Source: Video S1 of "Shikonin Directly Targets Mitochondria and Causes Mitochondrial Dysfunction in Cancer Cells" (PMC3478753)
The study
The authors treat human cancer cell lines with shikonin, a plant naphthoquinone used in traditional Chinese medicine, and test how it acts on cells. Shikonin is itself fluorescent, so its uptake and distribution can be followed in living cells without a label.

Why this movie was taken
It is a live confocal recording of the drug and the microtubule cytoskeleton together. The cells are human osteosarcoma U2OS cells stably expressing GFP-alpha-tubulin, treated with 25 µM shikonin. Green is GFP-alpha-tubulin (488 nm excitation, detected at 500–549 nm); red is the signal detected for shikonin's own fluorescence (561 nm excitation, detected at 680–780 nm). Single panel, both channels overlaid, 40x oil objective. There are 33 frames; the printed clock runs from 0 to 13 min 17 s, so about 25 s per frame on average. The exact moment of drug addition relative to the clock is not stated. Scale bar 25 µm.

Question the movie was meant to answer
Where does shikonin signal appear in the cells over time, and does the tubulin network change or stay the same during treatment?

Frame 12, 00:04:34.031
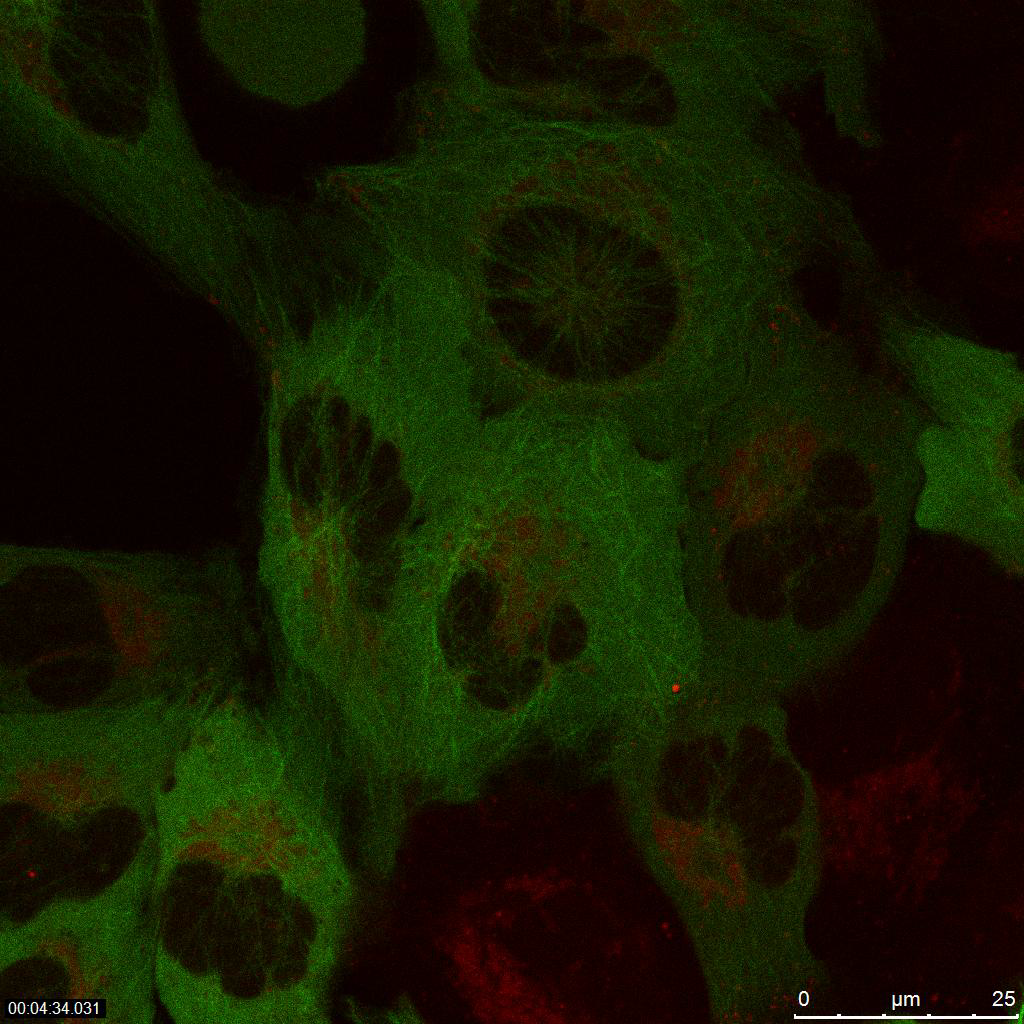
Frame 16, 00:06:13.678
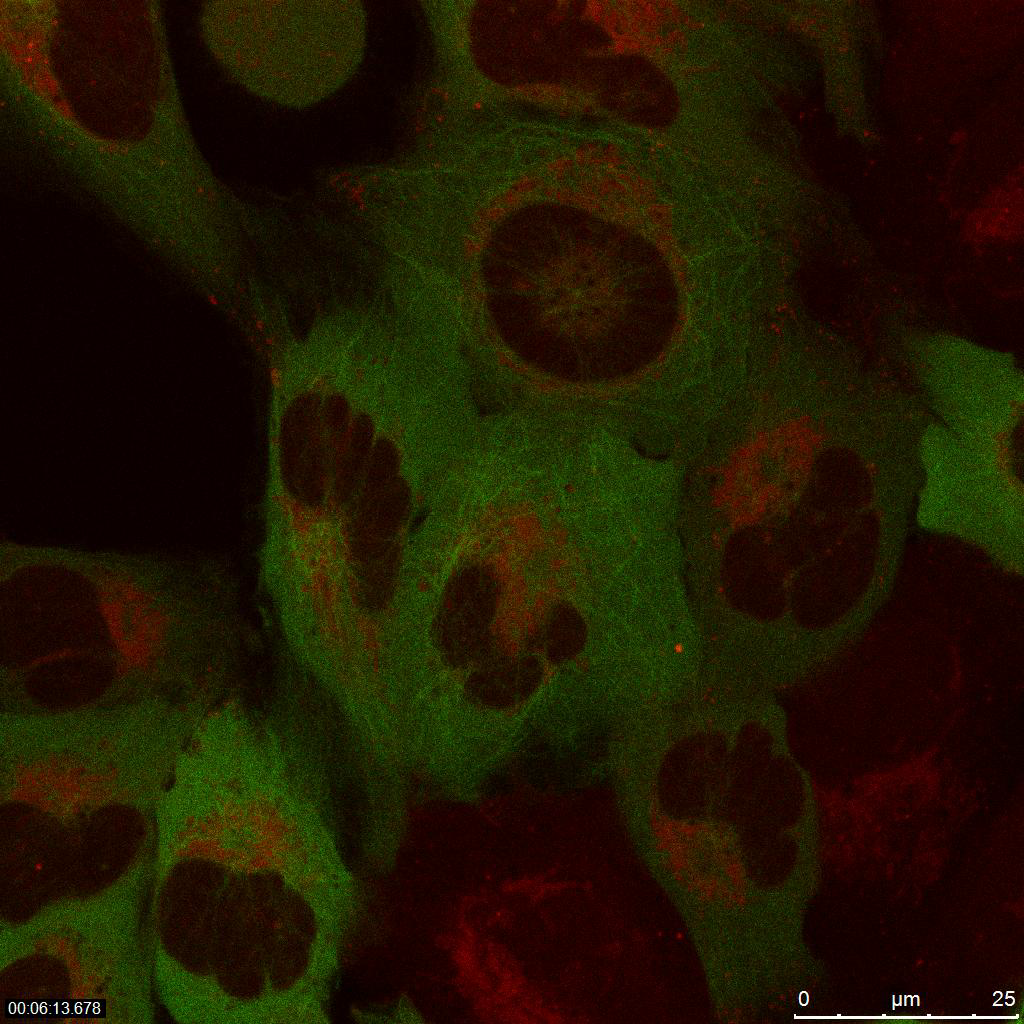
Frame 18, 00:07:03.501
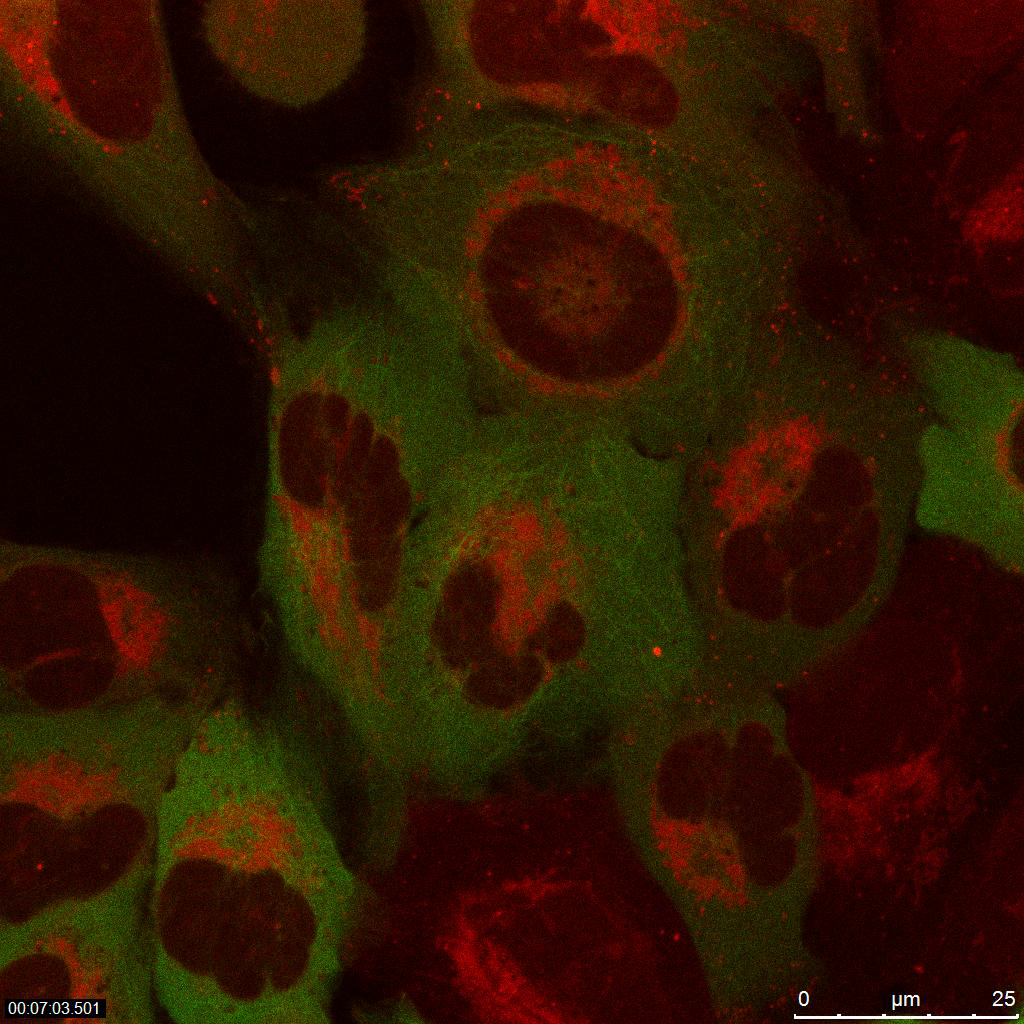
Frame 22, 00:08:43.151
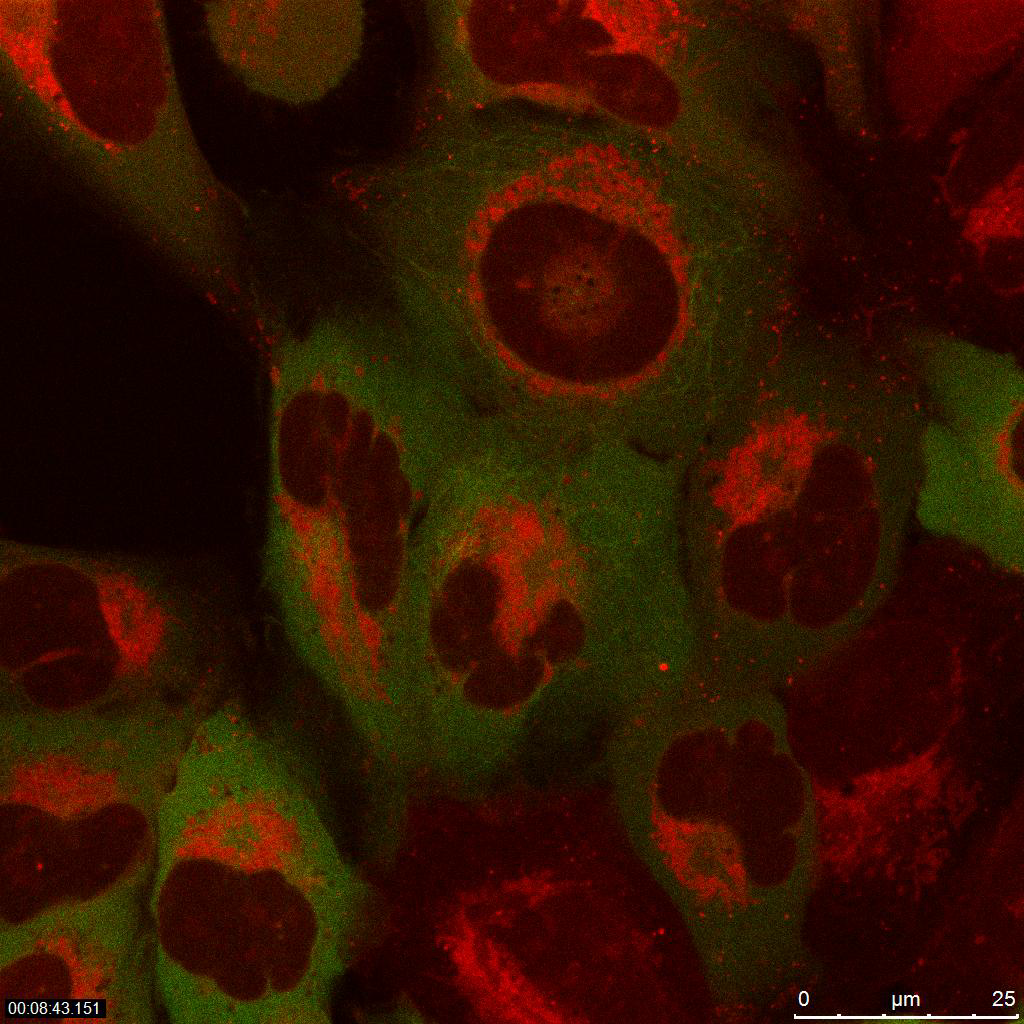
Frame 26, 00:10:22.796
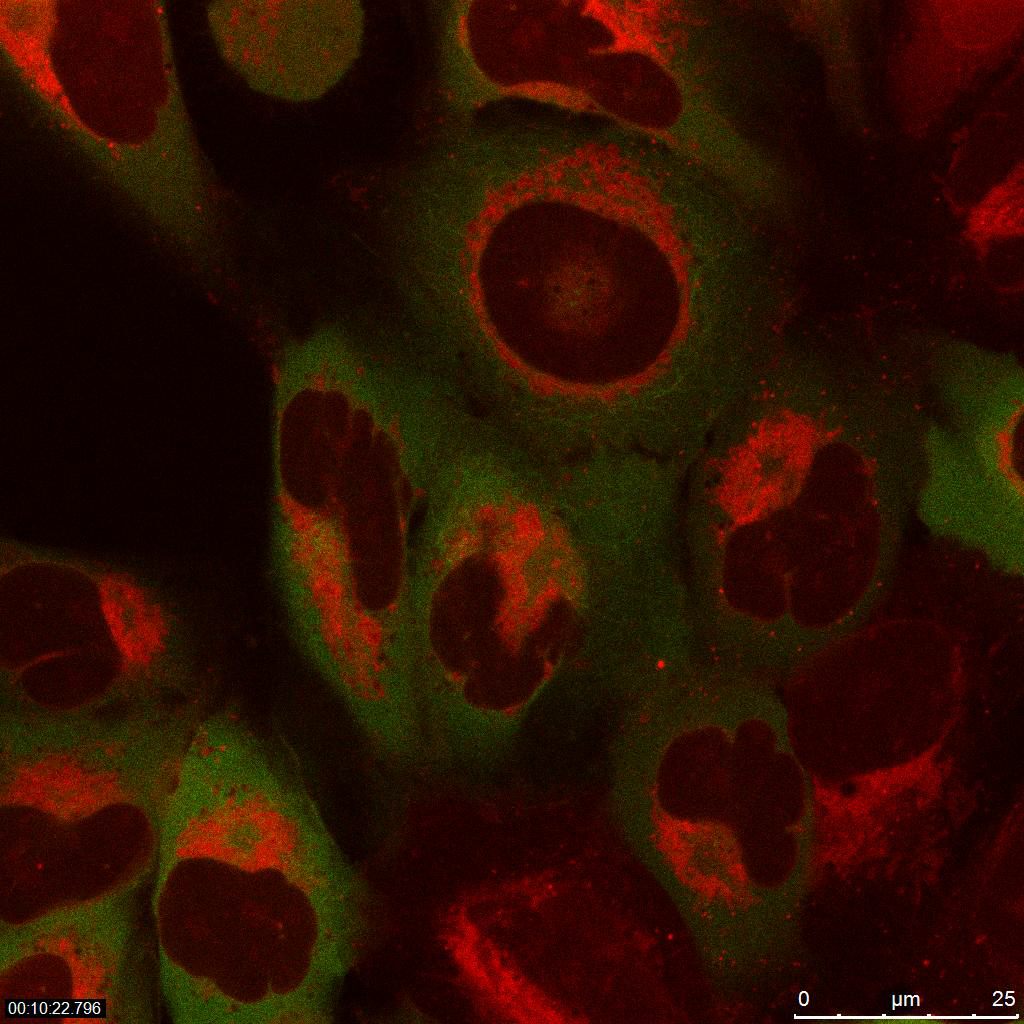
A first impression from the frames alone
Most distinct microtubules give way to diffuse tubulin within minutes of drug loading. Frames: the aster and lamellar filaments survive first drug entry (4:34-6:13), fade at about 7-9 min, and do not return at 12:52-13:17, when lamellae and nuclear lobes are back in a section close to that of 4:34. Diffuse GFP-tubulin still fills the lamellae, so tubulin is present but poorly resolved as polymer. Inference: slow, partial depolymerisation following arrested growth, not instant collapse. Quenching is unlikely because the rounded cell fills with drug for minutes without losing GFP-tubulin. Focus drift explains part of the mid-movie fading, and the late frames are dim and noisy.

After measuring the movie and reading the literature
Shikonin dissolves microtubules within minutes: already the paper's result
In one field of living cells, distinct microtubules were still visible about three minutes after shikonin entered but were largely gone in two cells and thinned in three others by about nine minutes, leaving diffuse tubulin; the movie's own paper states this loss.

No vehicle movie, z-stack or fixed-cell check exists here, so cause cannot be settled. What can be checked is whether filaments really go missing, and they do, in one field: clearly in 2 of 5 cells, partly in 3 of 5. The authors already say so.

Scanning alone costs brightness before drug arrives near frame 11: central-cell GFP falls from 89 to 56, while filament signal relative to the mean stays roughly flat in most regions, though it falls in the upper cell.

Filaments outlast drug entry. They are visible at frames 17-18, about three minutes after entry. From about frame 20 the section changes: slits between nuclear lobes vanish and lamellae darken. The first reader's 7-9 min therefore mixes focus with biology and is not upheld. Frames 29-31 contain jumps.

Frames 32-33 are the useful test. Their coarse structure returns to that of frames 12-18, and edges are about as sharp as in frames 17-18. Earlier pairs dimmed to the late level still show the aster and lamellar filaments; 32+33 do not. Left, right and lower-left cells keep some lines near their nuclei, and curled filaments surround the upper nucleus in another plane. The numbers agree in direction in 6 of 6 regions but are small, 3-14%, and some pre-drug values are as low. The picture carries the claim.

In the single sister movie, bright EB3 peaks fall from about 150 to under 10 soon after drug arrival, though they had begun falling earlier. Growth arrest then disassembly is a reasonable order, but it is inferred across two cell lines. In the tubulin movie, fine structure persists longer after drug at lag 3 in 6 of 6 regions from 4 cells, not in the filament-free cell, and less consistently at lags 2 and 4. Frozen microtubules would do that; so might still organelles or steadier focus.

Most likely this is partial disassembly. A small focus offset, or light damage helped by the drug, remains possible. Calcium, ATP, oxidants and direct tubulin attack are all untested.

The source paper reports fewer distinct filaments and diffuse tubulin in its text, Figure 4c and video legend. Its 324 s panel probably lies in the focus-shifted stretch, so frames 32-33 are better evidence than the figure. This work adds caveats, not a discovery.

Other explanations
1. Focus change: clearly operates in frames 20-28 and 29-31. Weaker for 32-33, where coarse structure returns and edges are as sharp as before. A sub-micrometre offset that skips a thin filament layer is not excluded. About 15% as the main cause.

2. Bleaching and noise: central GFP fell 37% over frames 1-10 (89 to 56) with filament signal roughly flat in most regions (upper cell fell 3.21 to 2.61); dimmed earlier frames still show filaments. Under 5% as the main cause.

3. Light damage, alone or with drug: frames 1-10 show no loss in most regions, but later frames carry more light and a fluorescent quinone. Only a vehicle movie would decide. About 15%.

4. Quenching or bleed-through: uniform quenching would not remove contrast relative to the mean; drug-filled GFP-negative cells stay dark in green, and Figure 1a places shikonin emission mainly above the 500-549 nm band. Under 5%. The first reader's rounded-cell argument is weak: that cell did not bleach before drug either (-0.2%/min, others -6 to -10), so it is an unusual reference.

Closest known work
PMC3478753 (opened; the only paper opened): same movie, same finding, same word 'disassembly'. Left as new: only the dimming, blur and section-matched checks, the warning on timing, surviving curled filaments, and a weak hint of longer filament persistence.

Not opened, openings only: PMC10177274 (hydrogen peroxide changes tubulin modifications in breast cells); PMC6270801 (review of naphthoquinone redox and alkylation). Related routes, not the same result. Ten searches surfaced no other title or opening on shikonin and live microtubule loss.

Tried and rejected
Whole-region high-pass contrast: rises in frames 20-28 through organelle shadows and section change, so it cannot date loss. First dimming control crashed, rerun. Anisotropic line metric: floor too high for strong claims. Whole-frame spot count in Video S2 was noise-limited, replaced by higher thresholds; the low threshold (>8) falls only from about 300-368 to 149-199. Blur control used simple noise, so it is a visual check only.

